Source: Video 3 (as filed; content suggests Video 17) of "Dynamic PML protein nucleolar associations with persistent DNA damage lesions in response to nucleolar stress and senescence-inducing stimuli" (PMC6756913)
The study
The authors treat human RPE-1 hTERT cells (telomerase-immortalised retinal pigment epithelium) with doxorubicin, a topoisomerase II inhibitor that damages DNA and inhibits rDNA transcription, and examine how PML protein relates to the nucleolus during treatment and after drug removal.

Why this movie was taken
It probably follows one small nuclear region in a living cell after 48 h in 0.75 µM doxorubicin and then drug washout. Cells stably express EGFP-PML IV (green, a PML isoform) and RFP-B23 (red, nucleophosmin, a nucleolar marker). The left panel appears to be the green/red merge and the right panel red alone. In that set, imaging was wide-field with a 40x oil objective at 37°C, in sessions up to about 34 h after washout. No clock or scale bar is visible; the frame interval is not given.

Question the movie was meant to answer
How, if at all, do the distributions of PML and B23 at and near a nucleolus change over time after drug removal?

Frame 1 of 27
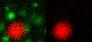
This is a patch of one human RPE-1 nucleus, where two kinds of membraneless compartment lie side by side. The nucleolus transcribes rDNA and assembles ribosomes, and B23 (nucleophosmin) concentrates in its outer, granular region, where late assembly takes place. PML is a SUMO-modified scaffold protein that normally builds nuclear bodies in the nucleoplasm, away from nucleoli. When topoisomerase II is poisoned and RNA polymerase I is inhibited, PML, particularly isoform IV, is known from other work to gather at the nucleolar surface as caps or rings. The movie probably asks what becomes of such contacts once doxorubicin is removed.

At the start, B23 fills a single compact, rounded nucleolus. That shape fits reduced rDNA transcription, since active nucleoli are often more irregular, but shape alone cannot prove it. PML IV is split among several bodies around the nucleolus: a bright, compact one close to its edge, weaker ones along its flanks, and a larger, dimmer patch farther off, which may be a loose assembly or a body out of focus. No continuous PML cap or ring encloses the B23 mass. The nearest body looks adjacent rather than fused, although wide-field imaging cannot exclude contact above or below.

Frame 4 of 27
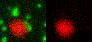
PML IV is accumulating on one flank of the nucleolus while the B23 compartment stays compact and rounded. Its signal there nearly triples, passing from a dim patch through an elongated streak, whereas the brightest free PML body gains only about a quarter. The scaffold is therefore probably being recruited to that flank rather than only coming into focus. In doxorubicin-treated RPE-1 cells, diffuse PML gathering around a nucleolar cap is known as the first stage of such contacts, and it needs PML's SUMO-interacting motif and a segment unique to isoform IV (PMC11466457). The streak then shows two foci, one overlapping the B23 edge slightly and a smaller one just beyond. All the PML bodies sharpen at that moment, so focus may add to this detail. PML still covers only part of the surface.

The brightest body keeps about the same distance from the nucleolus as both shift, so it is not visibly docking. Fainter PML material beside it comes close, and the body then looks elongated and brighter, suggesting fusion without proving it. The large dim patch moves outward to the edge of view, where a compact body replaces it, probably the same material shifting and coming into focus. B23 shows no clear redistribution, hence no visible sign yet of nucleolar recovery.

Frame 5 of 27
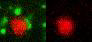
The PML beside the nucleolus remains fluid in its arrangement. The two flank foci join into one elongated streak along the B23 edge, brightest where it meets the nucleolus. Their earlier separation was therefore not a settled condensation into two bodies: the scaffold may be held together by weak, reversible SUMO-dependent contacts, or a single curved structure may be turning through focus. It covers one flank only, well short of a ring.

On the opposite side, one PML body loosens into a dim, irregular patch, while a compact bright focus now sits below it and the lowest body is no longer seen. That focus could be this body moved closer, or a neighbour that brightened or merged; the gap between frames leaves its identity open. The brightest body rounds up, as a relaxing condensate might, but a clear gap still separates it from the nucleolus. B23 stays compact, with no visible release into the surrounding PML.

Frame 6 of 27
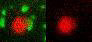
The PML material closest to the nucleolus turns with it. The brightest body, the pair on the opposite side and the flank streak all shift clockwise around B23, by roughly 15-25 degrees. Two small PML bodies farther out on the flank's side change angle by only about 5 degrees or less, so the whole nucleus is probably not turning rigidly in the image plane. The nucleolus and its surroundings may be turning within the nucleus, or the nucleus may be rolling so that material at different depths shifts differently. The opposite pair would then be the earlier loose patch and compact focus carried round.

The flank contact also changes. PML IV bows into a partial arc, brightest at its lower end, and its inner side overlaps the B23 edge. The nucleolus looks slightly fuller on that side, but no more uneven than before PML built up there, so blur or tilt explains this as well as a real bulge. The arc therefore shows PML shaping itself to the nucleolar edge, an early bowl-like contact, rather than a bud. The main B23 mass stays rounded and the brightest PML body remains undocked.

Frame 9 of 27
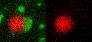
The PML contact develops from a partial arc into a rounded, dome-like compartment on the flank of the nucleolus. PML IV first brightens into a crescent, then curves inward at both ends around a dimmer centre, and finally appears as a broader, more filled lobe. The amount of PML there rises by about a quarter while the brightest free body does not gain, so the scaffold is growing as well as bending, and SUMO-dependent PML assembly could stabilise such a shell. The last, more filled look arrives as all the PML bodies soften, so focus or a shell tilted face-on may contribute. The bodies that can be followed keep their angles around B23, so further in-plane rotation does not explain the change.

B23 barely responds. Its outline reaches only slightly farther on the PML side than on the opposite side, a difference blur could produce, and the main nucleolus stays rounded. The overlap of the two signals therefore does not yet show nucleolar material entering the pocket. PML appears to be building its shell before the nucleolus visibly changes shape. The brightest PML body remains undocked, so PML-nucleolus contact is still selective, confined to this one flank.

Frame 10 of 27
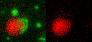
The PML-bordered pocket now looks more clearly like an extension of the nucleolus. PML IV is again concentrated in a curved outer shell, and B23 occupies much of the hollow between that shell and the main nucleolar mass. In the B23 signal alone, a broad, dimmer shoulder reaches toward the PML side, so the overlap is not only PML lying across the nucleolar edge. Nucleolar material is probably moving or bulging into the pocket, where it is thinner or less concentrated than in the main body. Tilt that brings an existing lobe into profile, or blur, could still contribute.

The filled lobe in the last frame was therefore more likely a shell seen partly face-on than a solid PML mass. B23 remains continuous with the nucleolus, with no neck or gap, so this is at most a bud. The brightest PML body largely keeps its place beside the nucleolus as the whole group shifts, and stays separate.

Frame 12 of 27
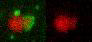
The nucleolus now carries a distinct side lobe, and the PML shell has moved outward with it. In the B23 signal, the broad shoulder lengthens first, then becomes a narrower, dimmer projection set off from the rounded main mass by a slight step in outline. PML IV still lines its far side and now reaches back along the lobe's margins, with B23 filling the space inside. This strengthens the reading of a PML-bordered bud, the funnel-like stage described in other doxorubicin-treated RPE-1 cells (PMC11466457), over simple blur. PML may be holding or drawing out a subset of nucleolar material, perhaps damaged rDNA with its associated proteins, but rDNA is not labelled and tilt could still lengthen the profile.

B23 remains continuous across the junction, so nothing has separated. The main mass dims at its peak by nearly a fifth while total B23 in view falls by only about 4%, which fits material spreading into the lobe better than bleaching, though focus could contribute. The brightest PML body shrinks slightly and nearly meets the B23 edge, so its earlier clear gap is closing, though it forms no cap there.

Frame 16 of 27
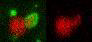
The nucleolar bud is being drawn farther out: its PML-lined tip moves away from the main B23 mass and the lobe lengthens between them. The B23 lobe first tapers into a wedge, then a notch deepens on its upper side, leaving a slanting bridge. That bridge is only slightly narrower than before, and B23 along it is as bright as in the lobe, both at roughly half the brightness of the main mass, so this is elongation more than pinching. PML IV keeps its curved shell over the outer end and extends back along both margins, with B23 still inside. PML there increases by about another third, so the shell is still being built as the lobe extends. PML is probably holding this material while it is drawn away or segregates from the nucleolus. The lobe and the brightest PML body also swing the same way around B23, so part of the shift is probably rotation, and tilt could exaggerate the narrowing.

Separation is therefore well short of complete. The gap beside the brightest PML body has reopened; its near-contact last time was not the start of docking. That leaves stable PML engagement at the bud, although a dim PML patch also lies against the nucleolus's lower edge.

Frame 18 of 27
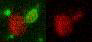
The bud is turning from an open, PML-capped extension into a nearly enclosed compartment. PML IV was strongest as a crescent over the outer end. It now spreads more evenly into an oval rim that also runs along the side facing the nucleolus, with B23 remaining inside as small patches. The total PML on the bud no longer rises, so the shell probably closes by rearranging scaffold already there rather than by recruiting more, although a shell turning through focus could also look more complete.

The B23 connection now begins to pinch. It stretches into an arm about half its former width as the lobe moves outward, and its dimmest point falls to about 70% of the lobe's brightness, so the bridge is weakened but still plain and the bud is not detached. The main nucleolus loses about a quarter of its peak brightness while total B23 in view falls only about a tenth and its outline enlarges slightly. Flattening or spreading therefore explains most of the dimming, with focus a possible part. A faint PML strand extends from the bud's tip, where a small body lay earlier, hinting at contact or fusion. The brightest PML body remains outside the nucleolus, without forming a cap.

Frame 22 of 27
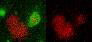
The bud separates: a portion of the nucleolus now sits inside its own PML shell, with a dark gap between it and the main B23 mass. The nucleolus first keeps a faint bridge and points toward the bud, as if still tethered. The B23 link then fades from its middle while the bud's B23 gathers into a rounded focus, and the gap widens. PML IV still tapers back toward the nucleolus after the B23 link is lost, then shortens into a more compact body around that focus. This is probably pinching and retraction, although a thread too dim to detect, or out of focus, could persist. In other work, such PML-wrapped nucleolar derivatives form as rRNA synthesis recovers and can hold damaged rDNA, which is unlabelled here.

The main nucleolus changes too, from compact to an oblique, bent mass with a hollow facing the bud. It may be relaxing after release or regaining activity, though rotation could contribute. The brightest PML body drifts away undocked.

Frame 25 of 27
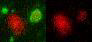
The separated nucleolar piece persists as its own PML-wrapped body, while the parent nucleolus becomes compact again without returning to a round shape. The hollow facing the released piece fills first, giving an oblique oval, and B23 then gathers into a shorter, broader mass with a bright centre, still about 1.4 times as long as wide. This could be a liquid-like condensate partly relaxing once a pull is released, though rotation or focus could contribute. The recovery of peak B23 brightness also shows that its earlier dimming was not bleaching. Because the bent shape was brief, it now looks more like a trace of separation than a sign of regained activity, as I suggested earlier.

PML IV loses most of its taper toward the nucleolus and closes into a rounder shell. B23 stays inside, first as a compact focus and then as a dimmer, patchier signal, so nucleolar material is retained rather than visibly released. The two compartments nearly meet midway, then the gap reopens without a clear B23 bridge re-forming. They have not re-fused; the PML shell may help prevent that. The brightest PML body remains undocked.

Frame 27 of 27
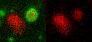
The released nucleolar piece settles into a rounded, PML-wrapped body that stays separate from its parent. The PML IV shell loses its last pointed end and becomes nearly spherical, as expected of a closed, condensate-like compartment no longer under pull. B23 inside gathers again into a rounded signal, so its earlier dim, patchy look was probably noise or focus rather than loss. The body drifts closer to the nucleolus, but a dark gap remains and no B23 bridge re-forms. The shell may be blocking re-fusion, though simple distance could do the same. Its form matches the PML-nucleolus-derived structures that other work finds beside reactivated nucleoli (PMC11466457).

The parent nucleolus stays oval and becomes uneven: B23 concentrates at one end and thins into a dim tail at the other. This weakens my reading of a simple relaxation after release; internal reorganisation, tilt or focus could explain it, and it does not prove that rDNA transcription has resumed. The formerly brightest PML body dims and moves toward the edge of view, never having docked. PML thus ends enclosing one nucleolar derivative, whose rDNA content and later fate remain unseen.

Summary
In this RPE-1 nucleus, probably followed after doxorubicin washout, PML accumulates on one flank of a nucleolus, and a portion of the nucleolus ends up inside a separate PML shell. Times are frame numbers, because the movie has no clock. In frame 1, B23 fills one compact nucleolus, with PML IV in scattered bodies around it. By frame 4 the PML on one flank has nearly tripled, and it keeps rising until about frame 15, to roughly six times its starting level, while the brightest free body shows no such gain. PML forms an arc in frame 6 and a dome by frame 9 with little change in B23. A B23 shoulder first stands out in frame 10, and by frame 12 a PML-lined, B23-containing lobe projects from the nucleolus. It lengthens through frame 16 with its B23 bridge still as bright as the lobe. By frame 18, PML surrounds most of the lobe and the bridge has narrowed to about half; its B23 link is lost over frames 20-23. In frame 27 a rounded PML body still holds B23, apart from its parent. The sequence resembles the bowl, funnel and PML-nucleolus-derived structure described in other work, where the last step accompanies return of RNA polymerase I activity (PMC11466457). PML probably holds or helps segregate this material through SUMO-dependent assembly, but the movie does not show what drives the separation.

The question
The movie answers the question clearly for this one nucleolus: PML and B23 change from flank contact (frames 4-9), through a PML-lined nucleolar bud (frames 10-19), to a separate PML-wrapped body containing B23 (frames 22-27). B23 redistributes by division of one mass into two rather than by visible dispersal; total B23 in view shows no lasting decline during budding and separation. The answer is partial for mechanism and generality. Wide-field blur, rotation and tilt could hide a thin link or exaggerate the narrowing. One region cannot show how common this is, and neither rRNA synthesis nor rDNA is labelled, so recovery and cargo remain unknown. The drug timing comes from the probable background, not from the frames.

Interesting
1. PML builds up on the flank from frame 1 to frame 9, before a B23 shoulder is measurable there (frame 10). PML may mark or shape the budding site, or an unseen nucleolar cap may recruit it. The order is fairly sure; causation is a guess. Once the bud is forming, PML stops increasing near frame 15, before the bridge breaks, so closure probably reshapes existing scaffold. Acute PML degradation after washout, with rapid 3D imaging, would test PML's role.

2. The brightest neighbouring PML body nearly touches the nucleolus in frame 12 yet never forms a cap. Proximity may therefore be insufficient, with local rDNA damage or SUMO-modified proteins licensing engagement; in other work, cap recognition needs PML's SUMO-interacting motif and an isoform IV-specific segment, and persistent rDNA breaks can trigger the contacts (PMC11466457). I am moderately sure it forms no cap, less sure why. Labelling rDNA, damage markers and SUMO, or inducing rDNA breaks locally, could test this.

3. The released piece nears its parent, most closely in frame 24, but shows no B23 re-fusion through frame 27. The PML shell may block coalescence, or the two may never touch. Confidence in a barrier is low: in another two-colour movie of this study (Supplementary Video 12), a small PML body holding faint B23 appears to merge with a PML-coated extension of a nucleolus, so PML-wrapped bodies may not always stay apart. Dissolving PML after separation would test for re-fusion, and photobleaching B23 would test exchange.

